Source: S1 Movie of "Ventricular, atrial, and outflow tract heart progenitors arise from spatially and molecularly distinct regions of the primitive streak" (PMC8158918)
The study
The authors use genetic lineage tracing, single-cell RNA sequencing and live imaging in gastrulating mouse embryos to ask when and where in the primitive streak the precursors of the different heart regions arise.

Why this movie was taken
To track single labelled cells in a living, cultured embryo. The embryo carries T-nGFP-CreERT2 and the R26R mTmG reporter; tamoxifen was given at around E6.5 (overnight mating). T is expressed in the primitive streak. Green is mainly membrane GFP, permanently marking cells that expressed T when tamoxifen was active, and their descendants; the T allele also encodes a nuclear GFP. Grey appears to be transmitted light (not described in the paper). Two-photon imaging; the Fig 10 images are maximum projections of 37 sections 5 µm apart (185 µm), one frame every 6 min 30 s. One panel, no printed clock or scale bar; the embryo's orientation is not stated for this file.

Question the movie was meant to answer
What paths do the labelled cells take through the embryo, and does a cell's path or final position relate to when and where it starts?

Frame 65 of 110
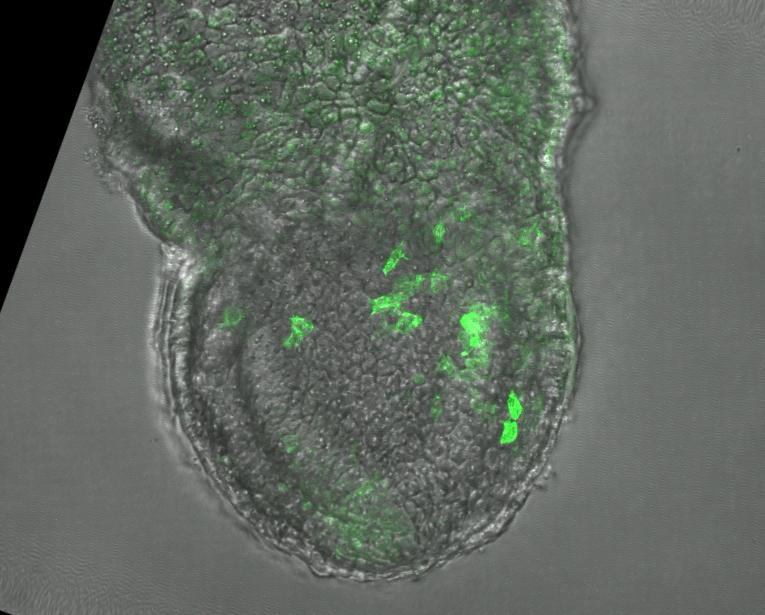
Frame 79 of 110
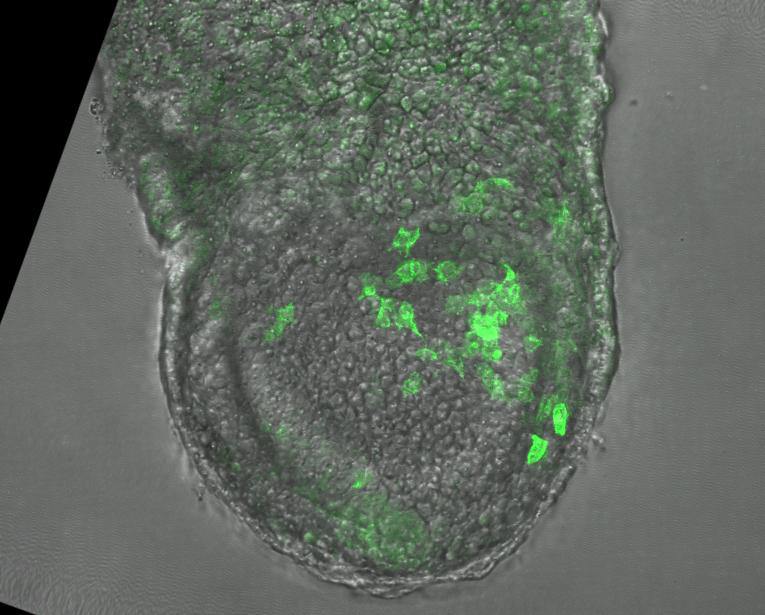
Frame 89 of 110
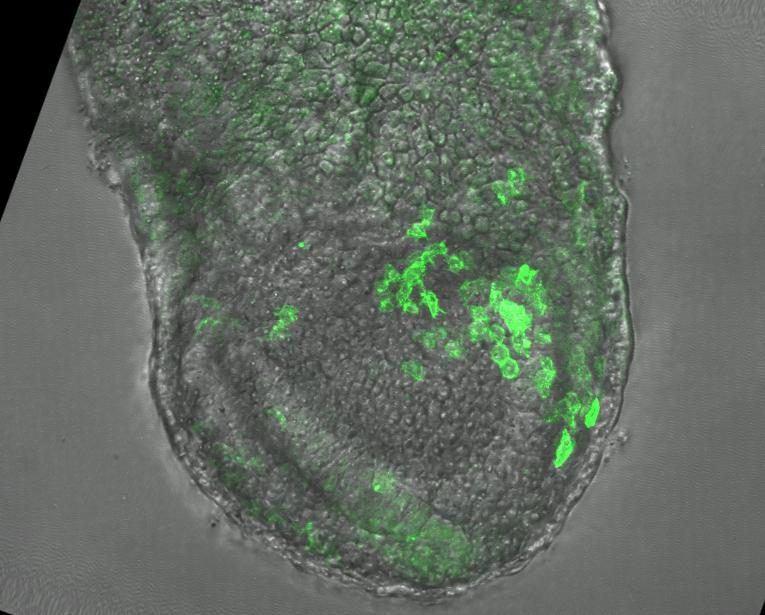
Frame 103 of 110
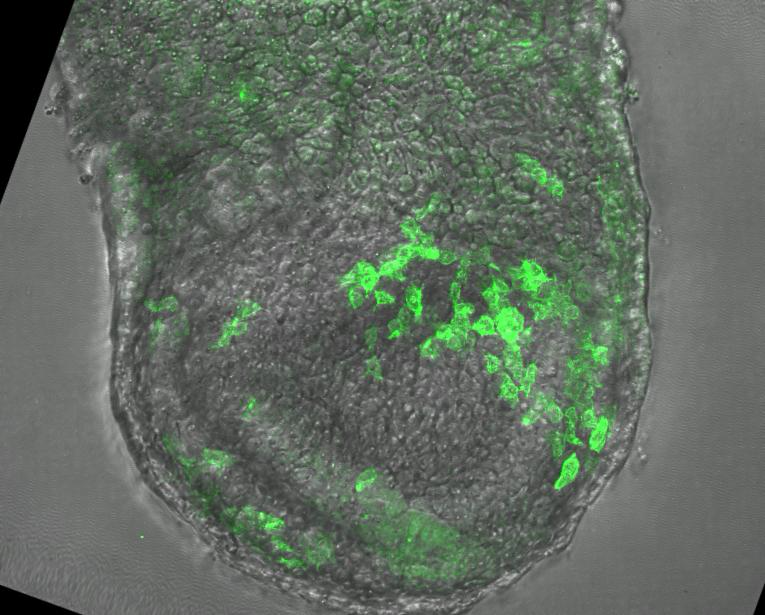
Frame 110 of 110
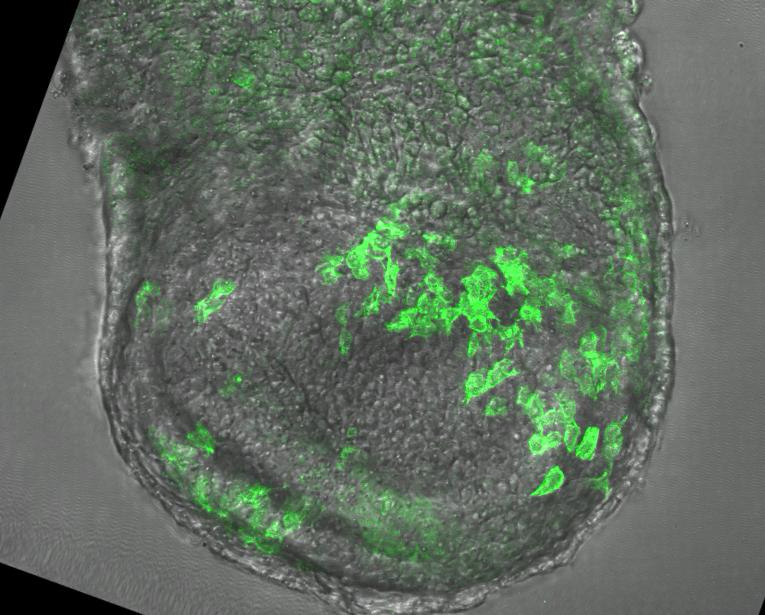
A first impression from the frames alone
A second labelled population fills the strip beside the diffuse distal signal late in the movie. This strip has only faint spots near frame 85, yet by frames 103-110 membrane-outlined cells form a nearly continuous row. They have no visible track from the upper network or the outer-wall cells, and they lie next to the epithelium carrying the diffuse signal, possibly nuclear GFP from active T. One reading is that a distal T-expressing source delivers a later cohort directly into this strip. Axial mesendoderm, late mesoderm or endoderm would all be candidates. That would bear on the paper's question, because time and place of exit would then differ between the two populations. Delayed reporter accumulation or a change of imaged depth could also reveal cells already there.

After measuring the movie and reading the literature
Late-appearing cells are the opposite heart wing
Labelled cells do fill a strip beside the node late in this mouse embryo movie; the paper's own figure marks that strip as the other arm of the heart-forming crescent, and the movie does not show that the glowing tip supplied it.

Two tests that a claim of origin needs, tracking in depth and staining, cannot be done from this projected movie. There is one embryo and no second movie.

The labelled strip is real. In coordinates tied to the embryo outline, pixels above threshold rise from 1% at frame 85 to 14% at frame 105, while medium and upper endoderm stay flat. Detected objects rise from 6 at frame 84 to 20 at frame 108. The onset is softer than described: faint spots are present from about frames 66-78, and by frame 86 ten objects already span the strip.

Does the glowing distal patch feed the strip? The evidence is against it as the main source, but not cleanly. Of 23 tracks lasting at least 6 frames, 16 are first detected well away from the distal end. Seven start there, and 3 of those 7 then move up the strip. Six of nine angle bins light up within frames 84-91, but a higher threshold gives a weak distal-first trend. Of two cells followed by hand, one stays at constant distance from an epithelial landmark and one may drift away from it. No cell is seen leaving the epithelium. Some local input near the node remains possible.

Why the cells appear late is untested. Eleven of 23 tracks brighten at least 1.5-fold and 12 do not, so reporter build-up alone is not enough. A change of view looked plausible because the node shifts across the embryo at frames 85-91, but it shifts partly back by 109, and epithelium on the same flank does not brighten. The near-side wall band fills over the same frames, from 4% to 34%, which fits late mesoderm becoming visible on both sides.

The source paper supplies the anatomy. Fig 10A outlines these cells as posterior cardiac crescent, labels the diffuse patch as node, and draws the midline through it. Fig 7 and S10 Fig show the same driver labelling mesoderm on both sides of the node. So the strip is most likely the opposite lateral wing, not axial tissue; no stain confirms this. The authors put no tracking arrows on it and do not discuss its timing. The nearest other paper opened already tracks timed mesodermal cohorts in 3D.

Verdict: observation confirmed; a distinct distal source is not supported, though a minor one is not excluded. The finding is ordinary crescent mesoderm already labelled in the paper.

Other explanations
1. Distal T+ node/anterior streak delivers a cohort directly into the strip. FOR: 7 of 23 longer tracks start at the distal end, 3 of 7 move up the strip, 4 of 10 late tracks start there; weak distal-first trend at the higher threshold; paper says late distal streak cells move to medial mesoderm. AGAINST: 16 of 23 start elsewhere; objects span the strip by frame 86; dark gap between strip and node from about frame 100; no cell seen leaving the epithelium. Main source 0.12; some local input cannot be excluded.
2. Change of view, depth or rotation reveals cells already there. FOR: node shift at 85-91. AGAINST: same-flank epithelium does not brighten and the node later shifts back. As sole cause 0.1.
3. Reporter build-up only. FOR: 11 of 23 tracks brighten; tamoxifen lasts at least 24 h. AGAINST: 12 of 23 do not; object count rises 6 to 20 between 84 and 108, though dim cells crossing the threshold would also raise it. As sole cause 0.2.
4. Axial mesendoderm: the drawn midline does not pass through the strip. 0.03.
5. Endoderm: some cells lie against the outer layer, but the upper cell is 42-89 px inside the outline. Partial contribution 0.08; not stained.
6. Gain or splice artefact: flat controls, rise begins before frame 99. 0.02.
7. True left-right delay: one embryo, mosaic label, oblique view. 0.04.

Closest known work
PMC8158918 (source, opened): same movie and same cells, named posterior cardiac crescent. Left unsaid: that they appear after about frame 85, and from where. PMC12170898 (EMBO J 2025, opened by keyword) is the nearest other paper: 3D tracking of mouse mesoderm; early proximal mesoderm gives LV/AVC, late proximal gives atria, distal mesoderm goes medially. Same timed-cohort idea, with the 3D tracks missing here. PMC3704669 (opened by keyword): mesoderm cells migrate individually, lateral and distal alike. PMC3521730 (chick, not opened, listing): bilateral heart fields from the streak. What is left as new: only the untracked timing of one strip in one embryo.

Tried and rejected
Local rigid registration drifted and failed at frame 99; replaced by outline coordinates. First node centroid was captured by brighter cells; replaced by a restricted window. Kymograph shows a faint trail from 108 to 128 degrees in frames 68-82, but the picked object jumps 37 px between 68 and 70, so it is not a secure exit. My first explanation gave weight to a change of view; the same-flank epithelium control did not support it and I withdrew that weight. Automatic linking is fragile: 63 of 86 tracks last under 6 frames, it uses hand-placed landmark positions, and the jump at 98>99 may create new track starts.

